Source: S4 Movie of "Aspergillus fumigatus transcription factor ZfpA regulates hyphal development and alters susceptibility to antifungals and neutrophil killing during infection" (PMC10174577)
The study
The authors compare wild-type (CEA10), zfpA-deletion and zfpA-overexpressing strains of this fungus, using infected zebrafish larvae, primary human neutrophils and antifungal drugs, to ask what ZfpA does during infection.

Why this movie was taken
It is an example from the co-incubation assays. Spores were grown for 8 h to the germling stage (short young hyphae), then freshly isolated neutrophils from healthy donors were added at 100 per spore in a 24-well plate, at 37°C and 5% CO2. Single panel, greyscale transmitted light, no fluorescence shown; 20x objective. The caption does not say which fungal strain this is. The black arrow marks the germling; a blue asterisk is the authors' mark for a neutrophil event. Images were taken every 3 min in a 12 h recording; the printed clock in this clip runs from 3 to 69 min. Scale bar 20 µm.

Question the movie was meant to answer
How do human neutrophils behave, in position and shape, when a germling is present?

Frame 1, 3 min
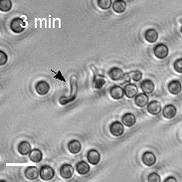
The system pairs an *Aspergillus fumigatus* germling with human neutrophils, the blood phagocytes that normally hold this mould in check. The germling is a swollen spore that has pushed out a young hypha about 20-25 µm long with one sharp bend. It extends at its tip, where wall polymers such as β-glucan and chitin are laid down. From other work, neutrophils recognise exposed β-glucan and opsonised fungal surfaces through receptors such as CR3 (Mac-1), and follow chemoattractants, including LTB4 released by neutrophils already in contact, so that they swarm. A hypha that outgrows a single cell must be attacked from outside, with oxidants, granule proteins and sometimes extracellular DNA traps. The experiment asks whether these cells find the germling, and how their position and shape change; the strain is not stated.

At 3 min the response has barely begun. Most neutrophils are still smooth spheres about 9 µm across, lacking the leading edge and tail of crawling cells, as expected of freshly settled, unpolarised cells. None touches the marked germling; the nearest lies roughly a cell diameter away. Their loose rows probably reflect settling. One exception is a dark, irregular body with a thin projection beside the germling, possibly an early-activated neutrophil, perhaps on a second fungal element; a still frame cannot decide.

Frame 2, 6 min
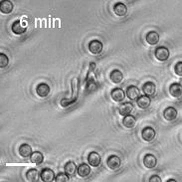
The first motile response is under way in the irregular body beside the germling. In 3 min it has gone from a compact dark lump to a longer, forked shape, and its near edge has closed from roughly 10 µm to about 4 µm from the hypha without clear contact. Reshaping this fast supports the earlier guess of an activated neutrophil, whose actin-driven protrusions and myosin contraction could account for it. Its upper projection persists and now ends in a knob, so it may still be gripping a second fungal element or debris. One approach cannot establish chemotaxis.

Most other neutrophils remain round and nearly in place. A few positions have emptied and others filled, including one near this body, but 3 min gaps leave open whether those cells crawled, rolled or settled. One cell in the neighbouring cluster has a less regular outline, perhaps early polarisation. The germling has not measurably lengthened, which is uninformative over so short an interval.

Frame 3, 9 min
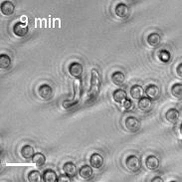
A first round neutrophil has probably reached the germling. The spot where a round cell sat about 20 µm from the hyphal tip is empty, and a cell of the same size now abuts the tip. If they are the same cell, it covered roughly 7 µm/min, a normal crawling speed. Nearby cells barely moved, but at least one other round cell farther off shifted 11 µm or more in the same 3 min without polarising, so passive drift is as plausible as crawling. The growing tip is where new wall is exposed, so receptor recognition there is possible, but one arrival could be chance. The cell is still round, with no visible spreading or engulfment.

The irregular body has lost its fork and knob and is now a smooth, elongated shape about 20 µm long, still separate from the hypha. This strengthens the case for a polarised neutrophil and weakens the idea that it was gripping debris, but its approach did not continue.

Two distant cells have changed nearly in place: the irregular cluster cell now appears as a compact 6 µm body, and another is small and refractile. Contraction and early activation are possible, though lifting out of focus could look similar.

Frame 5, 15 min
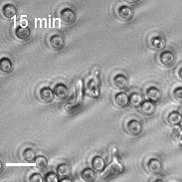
The irregular neutrophil is now engaging the flank of the germling, while the round cell at the tip has moved off. The irregular cell first put out ragged side projections, then gathered a broad body against the hypha, with contact or a gap of about 1 µm, behind a thin, knobbed tail pointing away. A broad front and trailing uropod fit Rac-driven actin protrusion at one end and Rho-myosin contraction at the other, though no engulfment is visible.

The tip arrival I suggested at 9 min was transient: that cell probably slid along the germling's side and, still round, now sits beside another neutrophil. A thin dark sheet between it and the germling's bend may be a protrusion.

A third neutrophil has spread into a triangle farther away, its tail pointing back toward the germling's side of the field. If it is the elongating cell seen 3 min earlier, it crawled about 20 µm away from the germling, so activation here is not simply attraction. The germling has not measurably lengthened.

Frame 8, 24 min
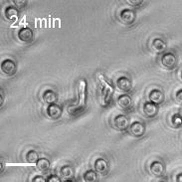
The irregular neutrophil has disengaged, so the contact I described at 15 min was probing rather than a committed attack. It first swung one end away from the germling, then at 21 min stretched about 20 µm between the hyphal flank and a round neighbour, and by 24 min had gathered into a narrow body about 8 µm from the hypha. Competing actin-rich protrusions, with one side losing adhesion, could produce this.

The nearby round cell slipped past its partner, touched the swollen spore end, then moved off about 4 µm, still without spreading. Two other round cells crossed the field in parallel at roughly 10 µm/min, suggesting loose cells carried by fluid; this weakens my crawling explanation for the 9 min arrival.

The triangular cell has gone from view. A distant neutrophil became ragged, then rounded again, so activation can be brief and away from the marked germling. No swarm has formed, and the hypha shows no clear growth or damage.

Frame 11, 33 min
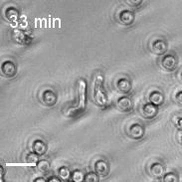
The irregular neutrophil is still probing the germling and has not committed to it. By 27 min it had pulled into a compact teardrop within about 1-2 µm of the hyphal flank. It then lengthened alongside the hypha, and by 33 min it lies roughly 5 µm off. Repeated approach and retreat fits short-lived actin protrusions and weak adhesion; nothing shows engulfment.

The round neutrophil beside the spore end left, speeding from about 2 to 4 µm/min. Another round cell travelled the same general way, covering about 24 µm in one 3 min step. Neither polarised, which favours passive drift of loosely attached cells. A faint contour remains at the germling's bend after the round cell's departure, so the sheet I called a possible protrusion at 15 min probably belongs to the germling or its optical fringe.

About 50 µm from the tip, a neutrophil that was smooth at 30 min is now ragged and granular. Abrupt activation is likely, though death-associated blebbing is possible; one frame cannot separate them. Measured from its bend, the hypha has gained only about 1 µm since 24 min, but this continues a slow advance of nearly 3 µm since 9 min, so the germling is probably alive and extending while it is probed.

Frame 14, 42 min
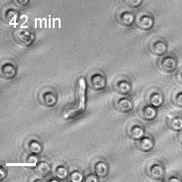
The irregular neutrophil has most likely lost its polarity beside the germling. It was a ragged 20 µm strip alongside the hypha at 36 min and a shorter, slimmer rod at 39 min. By 42 min a smooth cell about 9 µm across occupies one end of its former axis, about 2-3 µm from the hyphal tip. Retraction of protrusions under cortical actomyosin tension could round a cell this fast. However, other round cells also arrived between 39 and 42 min, so the original may have left and a drifting cell taken its place. Either way, the flank is vacated without visible engulfment.

The distant ragged neutrophil is still granular at 42 min, with only its outline becoming rounder. Reversible activation and the blebbing of a dying cell remain open.

The germling is growing, now apparently at both ends. The hyphal tip advances in each frame and gains about 2.5-3 µm over these 9 min, roughly 0.3 µm/min. From 36 min a narrow nub projects from the spore end and is about 1 µm longer by 42 min, probably a second germ tube emerging opposite the first. Contact so far has not stopped tip growth.

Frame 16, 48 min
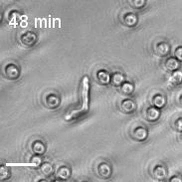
The germling is free of neutrophil contact throughout this interval, and no polarised cell is left beside it. After correction for a small whole-field drift, the round neutrophil near the tip moved about 5 µm by 45 min, with a small bulge on one side that could be a residual protrusion. That weakly favours the original cell having rounded up over a replacement.

By 48 min three round neutrophils form a touching chain whose nearest member lies about 5 µm from the tip. A second cell that had appeared nearby at 45 min may have joined it, but identities are uncertain. Neutrophil-neutrophil adhesion, perhaps through integrins, could hold the chain; unspread cells simply drifting together would look the same, so this is not evidence of a swarm.

The distant, formerly ragged neutrophil is smooth and round by 45 min and stays in place, which favours reversible activation over death-associated blebbing, though its viability is untested. Another ragged cell now appears about 60 µm from the germling.

The hyphal tip gains about another 2 µm and the spore-end outgrowth more than 1 µm, each at roughly 0.2-0.3 µm/min. Two ends lengthening away from a fixed bend are hard to explain by tilt or focus, so the fungus is probably extending from both poles while no neutrophil restrains it.

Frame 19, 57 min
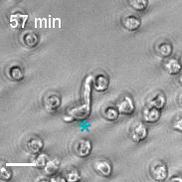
A neutrophil now appears to be engaging the germling closely for the first time since the irregular cell left its flank. By 51 min the chain had broken up, supporting loose association, and two round cells lay against or within about 2 µm of the hyphal flank without spreading; both positions were vacated by 54 min. At 54 min a ragged cell about 15 µm long sat near the bend, trailing thin material toward it, while a round cell lay just below. By 57 min a flattened body fills the crook between spore end and hypha, where the authors place their asterisk. Either cell could be its source. Receptor-driven spreading on the fungal wall is likely, but engulfment is not resolved. Another neutrophil abuts the tip.

Between 54 and 57 min, more than half of the neutrophils across the field also became angular or ragged, several of them without leaving their places, while others stayed round. Such near-synchrony suggests a shared stimulus, perhaps LTB4 relay or a change in the medium; a focus shift could exaggerate texture but not the new angular outlines. They have not converged, so this is activation without a demonstrated swarm. The germling was still extending slowly at both ends up to 54 min, and its hyphal end now curves, through growth or displacement.

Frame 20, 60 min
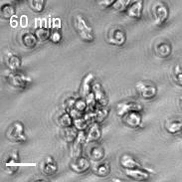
Neutrophils have now swarmed onto the germling. In 3 min about a dozen cells packed around the spore end, bend and lower hypha, leaving only the last 10 µm or so of the tip exposed. Below the cluster, triangular and stretched cells taper into it, as expected of actin-driven crawling toward a source, and round cells queue behind them. At 57 min only some six to eight neutrophils lay within 40 µm, so others probably came from farther, at over 10 µm/min, or from above the focal plane. Passive drift could bring some in but would not explain their polarised shapes or their gathering at this one site.

In other work, engaged neutrophils release LTB4 that neighbours amplify, giving this abrupt onset; the contact at the crook at 57 min may have been the trigger. My "activation without a swarm" there was probably its prelude. Many outlying cells are now elongated too, though not all point inward. Hyphal damage is hidden.

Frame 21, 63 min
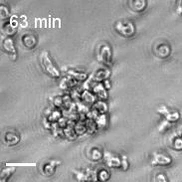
The swarm is still recruiting and has tightened into a compact neutrophil aggregate that nearly buries the germling. From about a dozen cells at 60 min it has grown to roughly 25-30, spanning about 40-45 µm. The tapering stream below it has gone and the lower border is now rounded, so those cells were probably drawn in. Close packing makes individual cells angular; integrin-mediated adhesion between neutrophils probably helps hold them together.

Recruitment now extends around the tip, where neutrophils flank the last, barely visible stretch of hypha. A stretched cell about 20 µm long touches the upper edge; if it is the elongated cell previously beyond the tip, it crawled about 11 µm/min. Nearby space has emptied as the cluster grew, consistent with an LTB4-type relay, though no mediator is measured here. Some round cells have barely moved, including one within 15 µm of the cluster, so responsiveness varies. Whether the enclosed hypha is damaged remains hidden.

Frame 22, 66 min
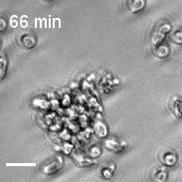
The swarm is still growing, but mainly along its lower side, where the aggregate has advanced roughly 10-15 µm and is now about 60 µm long. Its new border reaches a round neutrophil that barely moved, so the crowd came to that cell; it was not recruited by its own crawling. Elongated cells still point into the border, consistent with continued chemotaxis. The upper border has drawn inward, and the stretched cell there is gone, probably absorbed. Together these changes suggest cells rearranging within an adhesive mass, not simple addition at its edge.

Individual outlines are harder to follow and dark gaps have deepened, probably because neutrophils are piling up, though focus contributes. Near the former tip, a granular, knobbed body about 12 µm across could be a strongly activated or blebbing neutrophil; neither death nor DNA trap release can be read here. A distant round cell remains in place, so recruitment is still selective. Nearly all of the hypha is hidden; a short stub where its tip lay at 63 min may still be hypha, but it cannot show whether the fungus is growing or dead.

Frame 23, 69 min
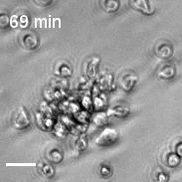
The swarm has stopped expanding and is reorganising: its lower extension has gone, so the growth I described at 66 min was transient. The lower border has withdrawn by nearly 20 µm, leaving a compact mass about 45 µm across. Some of those neutrophils were probably pulled inward by contractility and cell-cell adhesion. Others may have detached, since a broad, angular cell about 15 µm long and several smaller cells now lie separately below the mass.

Recruitment probably continues elsewhere. New neutrophils crowd the upper border, and an elongated cell touches the side with its narrow end. Other polarised cells nearby do not all point inward, so arrival and departure may coexist. In other work, desensitisation to swarm attractants limits swarms; one interval cannot show that here.

The granular body near the former tip persists and now joins the aggregate, without clear evidence of death or DNA trap release. A dark seam through the cluster could be hypha or a gap between cells, so containment is visible but killing is not.

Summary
Human neutrophils share a well with an *A. fumigatus* germling, a tip-growing target too long for easy engulfment by one cell. At 3 min most neutrophils are round and unpolarised. One activated cell repeatedly probes the hyphal flank until about 39 min without visibly engulfing it. Round cells come and go, some probably carried by fluid. Measured from its bend, the hyphal tip advances roughly 8 µm between 9 and 54 min, faster after about 30 min (near 0.25 µm/min), and from 36 min a second outgrowth at the spore end gains about 3 µm. The germling was therefore alive and extending while it was probed.

At 57 min a neutrophil flattens against the bend and more than half of the others become angular. By 60 min about a dozen surround the germling, and by 63 min about 25-30. The aggregate extends at 66 min, then compacts by 69 min. In other work, LTB4 relayed between neutrophils drives such swarming [PMC9038224]; here it is inferred. Whether the hypha was killed cannot be seen: in the companion recordings, which carry a fungal viability signal, germlings inside similar clusters sometimes lost it and sometimes kept it.

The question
Partly answered. After about 50 min of mostly unpolarised, scattered behaviour, the neutrophils change shape and gather densely on the germling. The shape change is clear from 54 min (mostly round) to 57 and 60 min (angular, tapered, elongated). The change in position is clear at 60 and 63 min, with the aggregate still present at 69 min. Gathering at this one site supports directed recruitment, but 3 min gaps prevent reliable tracking and some cells stay round or point elsewhere. The long delay is not general: in the companion wild-type and zfpA-deletion recordings, elongated neutrophils are already present at 0 min and clusters have formed by 15 min, though those clocks may start differently. One germling, an unstated strain and no germling-free control in this clip mean that it cannot show that the fungus caused the shape change, or anything about ZfpA.

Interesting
Early probing did not start a swarm, whereas spreading at the bend at 57 min preceded one by 3 min or less. On *Candida* hyphae, a pioneer neutrophil took about 4 min on average, and 1-13 min in all, from attachment to a spreading calcium signal [PMC12256248], so that contact is a plausible trigger. Sustained contact, or damage to the pioneer cell, may be required. Confidence is low from one event. Test: calcium and viability dyes, with faster imaging of many germlings.

Neutrophils changed shape across the field between 54 and 57 min, before converging. A relayed signal could do this, but so could a change in the medium or delayed adhesion. The shape change is fairly certain, its cause is not. Test: germling-free wells, and blocking LTB4 synthesis or its receptor BLT1.

The germling grows at two sites: the hyphal tip and, from 36 min, the spore end. Steady lengthening of both away from a fixed bend makes tilt or focus an unlikely cause, so a second germ tube is probable. Both ends were still extending, slowly, just before the swarm arrived. Whether the swarm stops them is hidden. Test: pulse-labelling the fungal wall with a non-toxic dye and z-stacks, continued into the swarm.

